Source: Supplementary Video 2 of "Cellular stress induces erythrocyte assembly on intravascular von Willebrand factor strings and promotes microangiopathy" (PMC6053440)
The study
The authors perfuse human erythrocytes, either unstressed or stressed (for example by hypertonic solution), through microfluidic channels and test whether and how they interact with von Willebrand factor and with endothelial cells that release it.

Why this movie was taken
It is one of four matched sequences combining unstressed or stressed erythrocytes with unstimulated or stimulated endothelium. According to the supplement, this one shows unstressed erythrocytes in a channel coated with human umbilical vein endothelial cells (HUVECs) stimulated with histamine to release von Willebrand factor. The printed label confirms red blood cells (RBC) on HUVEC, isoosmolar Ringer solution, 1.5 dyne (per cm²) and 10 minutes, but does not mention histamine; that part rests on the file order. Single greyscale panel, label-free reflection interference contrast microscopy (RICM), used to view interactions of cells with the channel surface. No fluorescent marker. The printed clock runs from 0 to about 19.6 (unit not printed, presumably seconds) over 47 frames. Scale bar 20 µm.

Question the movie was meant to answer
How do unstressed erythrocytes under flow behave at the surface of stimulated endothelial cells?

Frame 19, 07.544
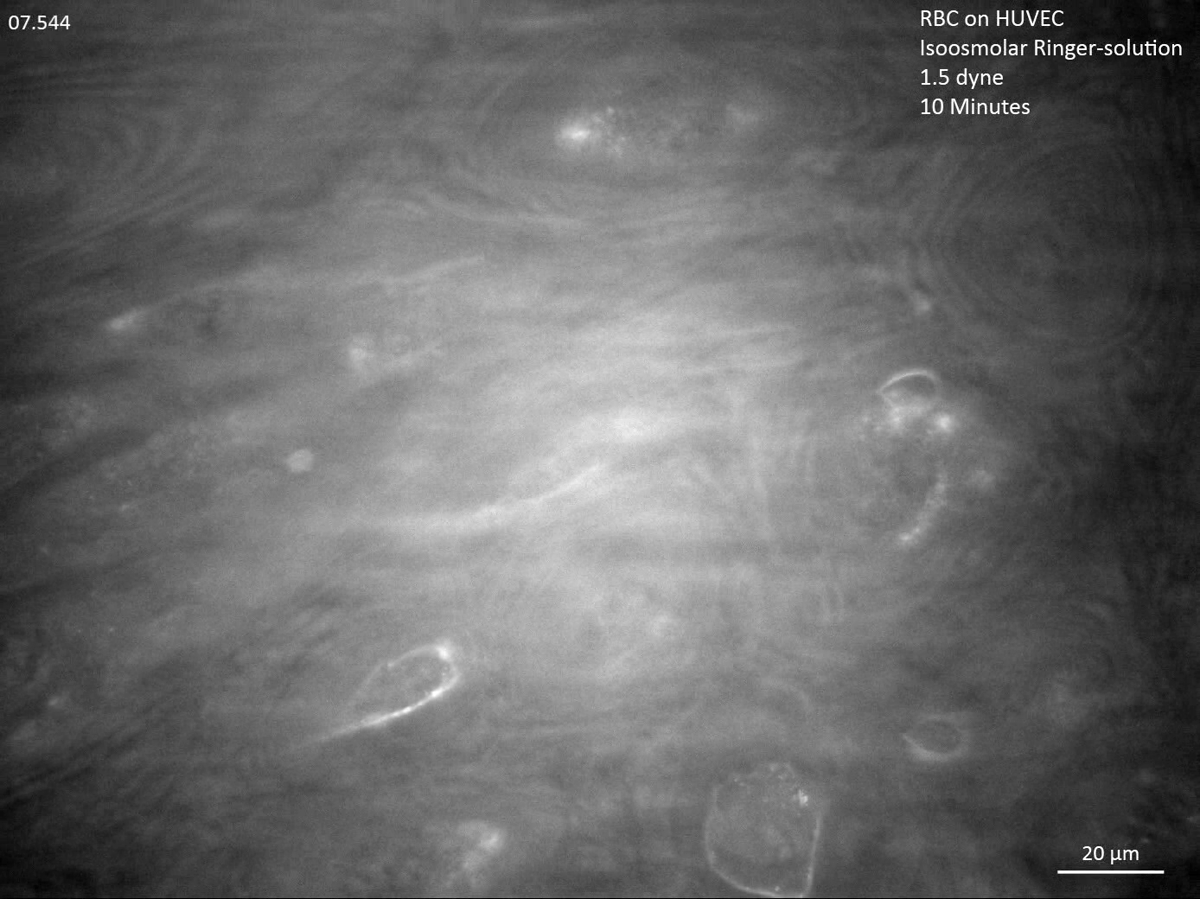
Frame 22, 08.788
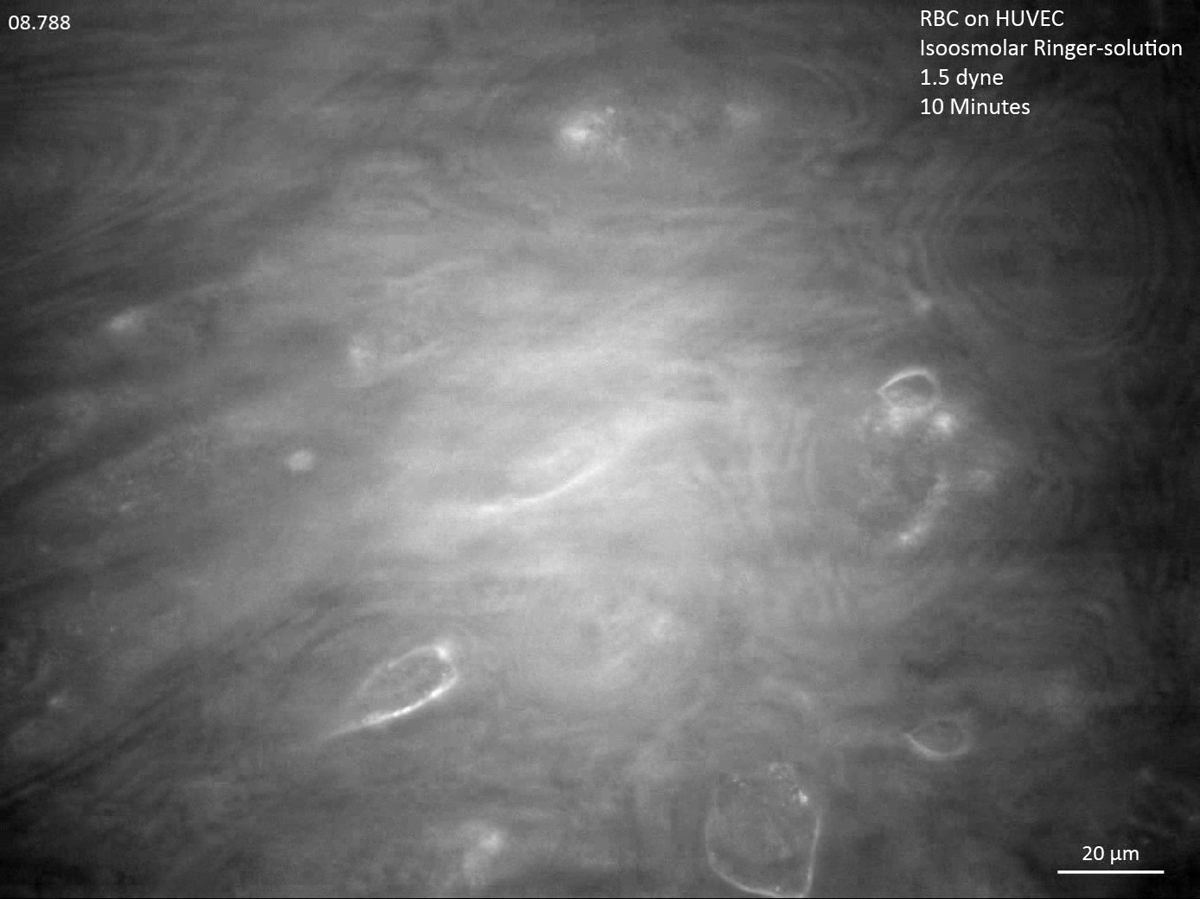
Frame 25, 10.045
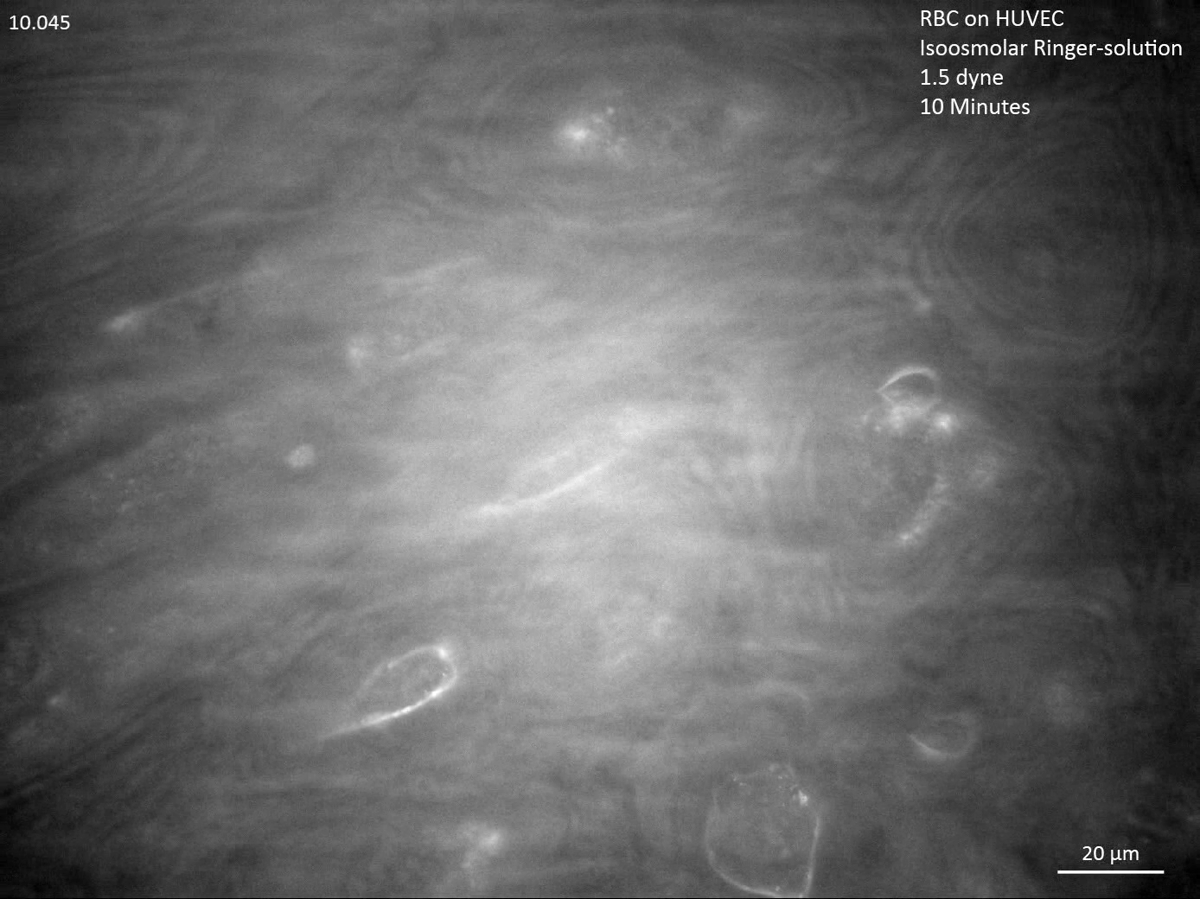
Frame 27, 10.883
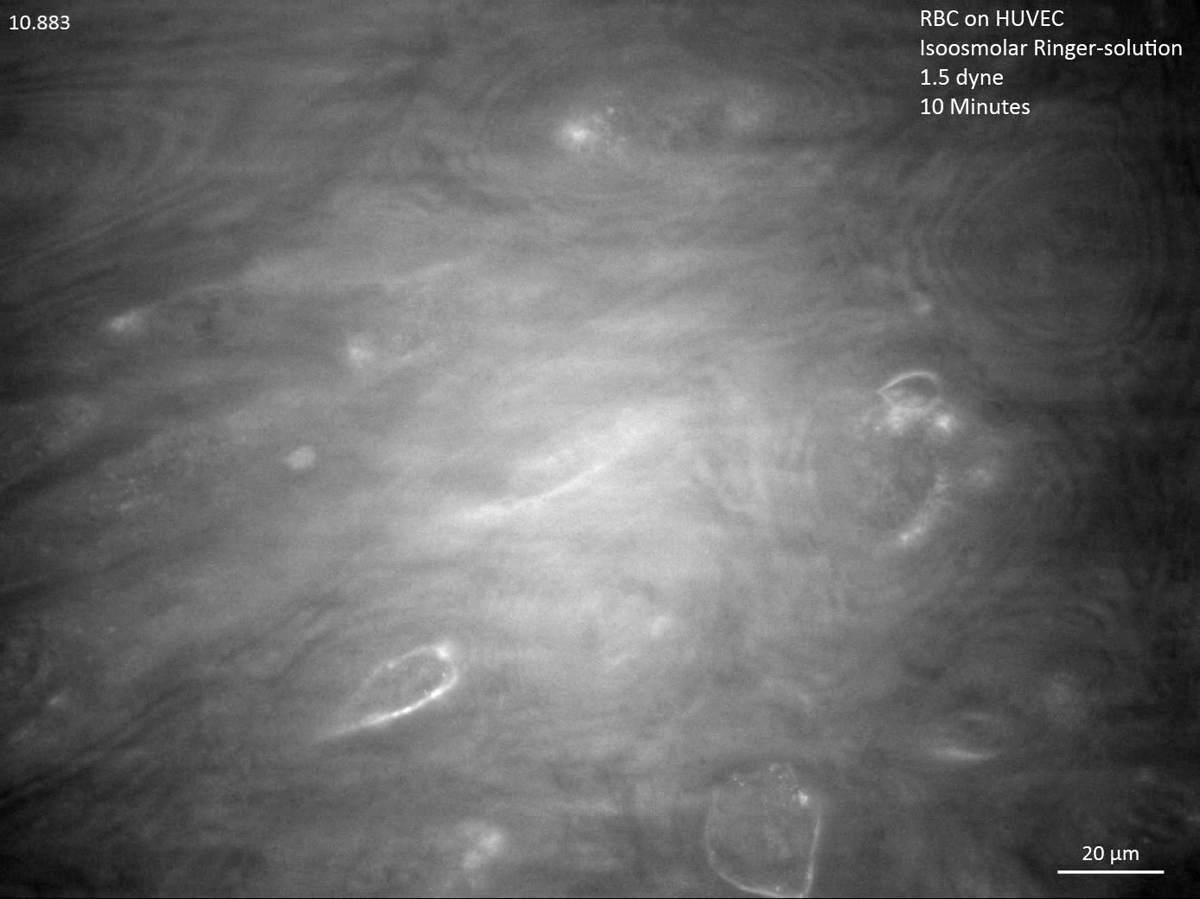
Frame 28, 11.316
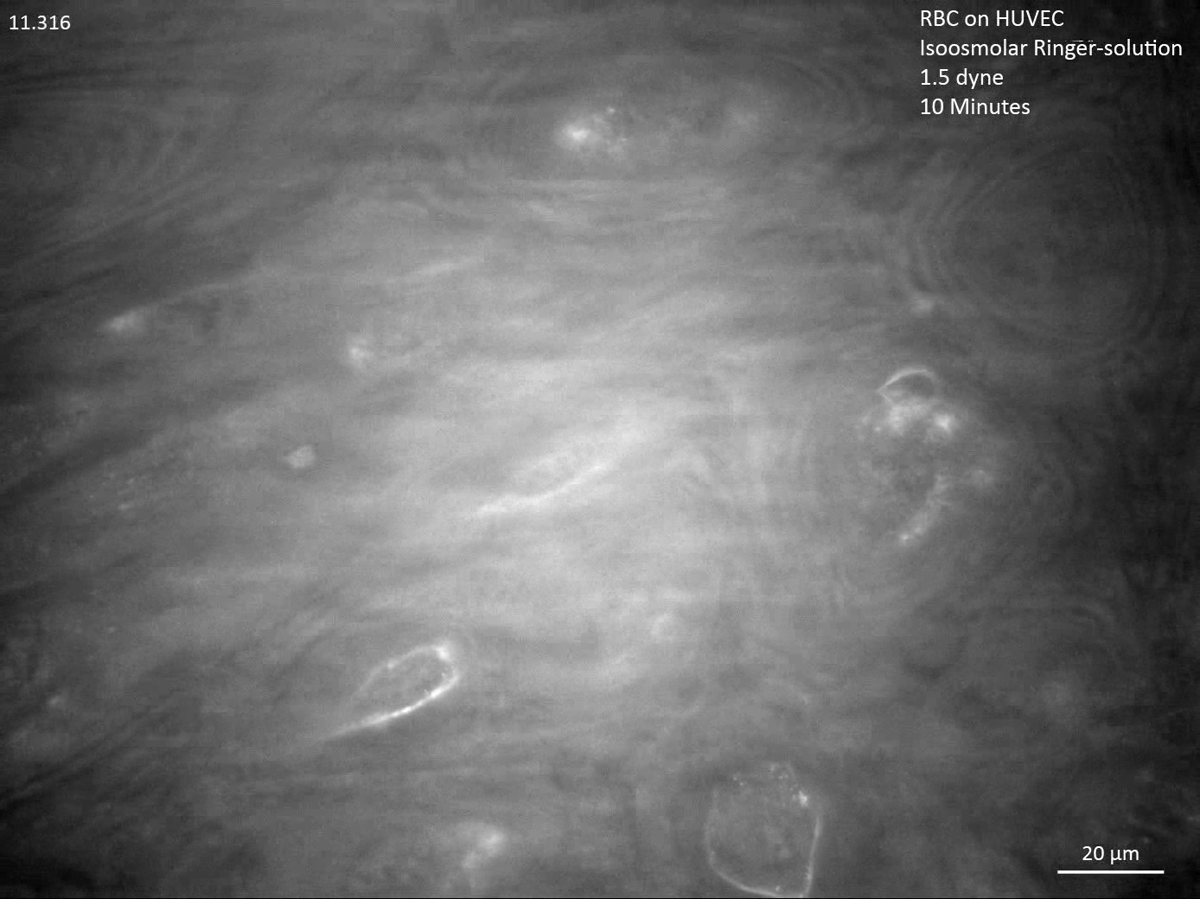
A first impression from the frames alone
All three transient captures lie on one line along the flow, as if they shared a track. Seen: the two complete outlines and the partial teardrop at the edge sit within roughly 2 µm of each other across the streaks, less than one cell width, although the field is about 165 µm across in that direction. Along the streaks they span about 110 µm (roughly 60 µm, then 45 µm). The notes treated them as separate sites. The edge capture appears as the first cell releases, and the upstream capture appears one sample later. Known: anchored von Willebrand factor strings can run along the flow for very long distances. Inference: one flow-aligned string or strand, or an endothelial margin along the flow, could hold cells at several points, and the edge outline could be the released cell caught again on the same track. Alternatives are a favoured lane of near-wall cells, surface relief or focus, or chance with only three events. No string is visible.

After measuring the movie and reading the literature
Caught red cells in one lane, probably coincidence
Two red cells were briefly caught nearly in line along the flow, which chance readily allows; the third outline is clear in only one frame and is probably the first cell leaving, and nothing in the film shows a shared strand.

Two erythrocytes with an upstream-pointing tip stop at the surface, for 10 and 6 frames (frames 18-27 and 29-34). A third outline, cropped by the right edge, is clear only in frame 29, so calling it a capture goes beyond what is seen. All three lie close to one line along the streaks, but geometric centres spread about 3.6 µm across the flow rather than 2 µm, over about 111 µm along it.

What the track idea needs and could not be tested here is a stain of this field and more arrests in it. The film has two.

The third outline is probably the first cell. That cell creeps 1.7 µm downstream while held and is smeared in frame 27. Two frames later the edge outline has the same height and rim separation. Its visible part matches the first cell with correlation 0.82, a level reached by 1 of 384 cell patches from Videos 3 and 4. With only 45 px in view, identity is inferred. If so, that alignment is just the streamline, and two independent cells remain about 3 µm apart across some 160 µm: a chance of about 4%, before allowing for the pattern being noticed afterwards.

Some measurements lean the other way. Three independent events would align by chance in only 0.05-0.2% of draws. The edge outline is sharp, so that cell had slowed again. Streak contrast peaks at one row in two gaps, although it is not exceptional after searching 45 rows and is absent downstream of the first cell. Video 1 shows one reused spot. The lower field is somewhat sharper, which may favour seeing captures there. Far-apart captures in 0 of 3 other movies show excess alignment, in a weak test.

The condition matters too. Videos 1 and 2 are probably swapped: Video 1 prints '50 µM Histamin' and this one does not, while the stressed pair agrees with its caption. If the label is right, this is unstimulated endothelium, which the authors say lacks the long von Willebrand fibres. That weakens the string reading; what held the cells is unknown.

The source shows stressed cells in rows on fibres, and PMC5332109 shows flow-aligned rows on activated endothelium and random low-level binding on control cells. The proposed mechanism is already published and this film adds no evidence for it. The possible file swap is the more useful by-product.

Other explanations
1. Shared VWF string: about 5%. For: strings run along flow and hold erythrocytes in rows (Suppl. Fig. 3A; PMC5332109). Against: none is visible, although RICM need not show a bare string. The condition is also doubtful: this movie's label lacks histamine, while the Video 1 file prints '50 µM Histamin'. In the stressed pair the label is on Video 4, matching the caption. Videos 1 and 2 are thus probably swapped (1 of 2 pairs conflicts with the caption; inference, since the label itself could be wrong), making this the unstimulated field, where the paper reports no VWF fibres.

2. Endothelial margin or ridge: about 10%. For: streak contrast at row 745 in two gaps (z 2.3 and 2.8; about 10th and 6th of 700 rows). Against: the best of 45 rows was taken, it is absent just downstream of cell 1 (z 0.8), and static lines are mostly oblique or curved.

3. Favoured near-wall zone, relief or focus: about 15%. For: static sharpness 0.0096-0.0114 at rows 690-850, against 0.0066-0.0092 above, and relative flicker raised over rows 730-850 in some columns. Against: a broad zone, not a 3 µm lane.

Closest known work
Nearest: PMC5332109 (opened at keyword passages). Calcium-loaded erythrocytes on histamine- or thrombin-activated HUVEC adhere in clusters aligned with the flow on VWF strings, and at low levels in a random fashion on control-treated cells. Same: erythrocytes lined up along the flow on endothelium. Differs: treated cells, labelled strings, many cells; here untreated cells, two transient arrests, no label. Left as new: only two brief arrests of untreated cells about 3 µm apart across the flow, which is not a finding by itself.

PMC6053440 (source, opened): rows of stressed cells on VWF fibres.

PMC8652131 (opened): VWF string lengths on histamine-stimulated HUVEC with platelets; strings over 25 µm counted as a separate class. No erythrocyte arrests in the passages read.

PMC8228733 (not opened): review of erythrocyte tethering.

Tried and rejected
- Stage drift, spliced or repeated frames: 0.2 px drift or less, no abnormal frame differences.
- Static line across all three sites: not found.
- Traffic confined to the lane: not found.
- Edge outline present for frames 28-30, as I first read it: withdrawn. It exceeds background only in frame 29.
- Whole-template match for the edge cell: uninformative because it is cut off; replaced by a partial match with a null.
- Alignment statistic in Videos 1, 3 and 4: no excess, low power. The detector recovers both complete captures here.

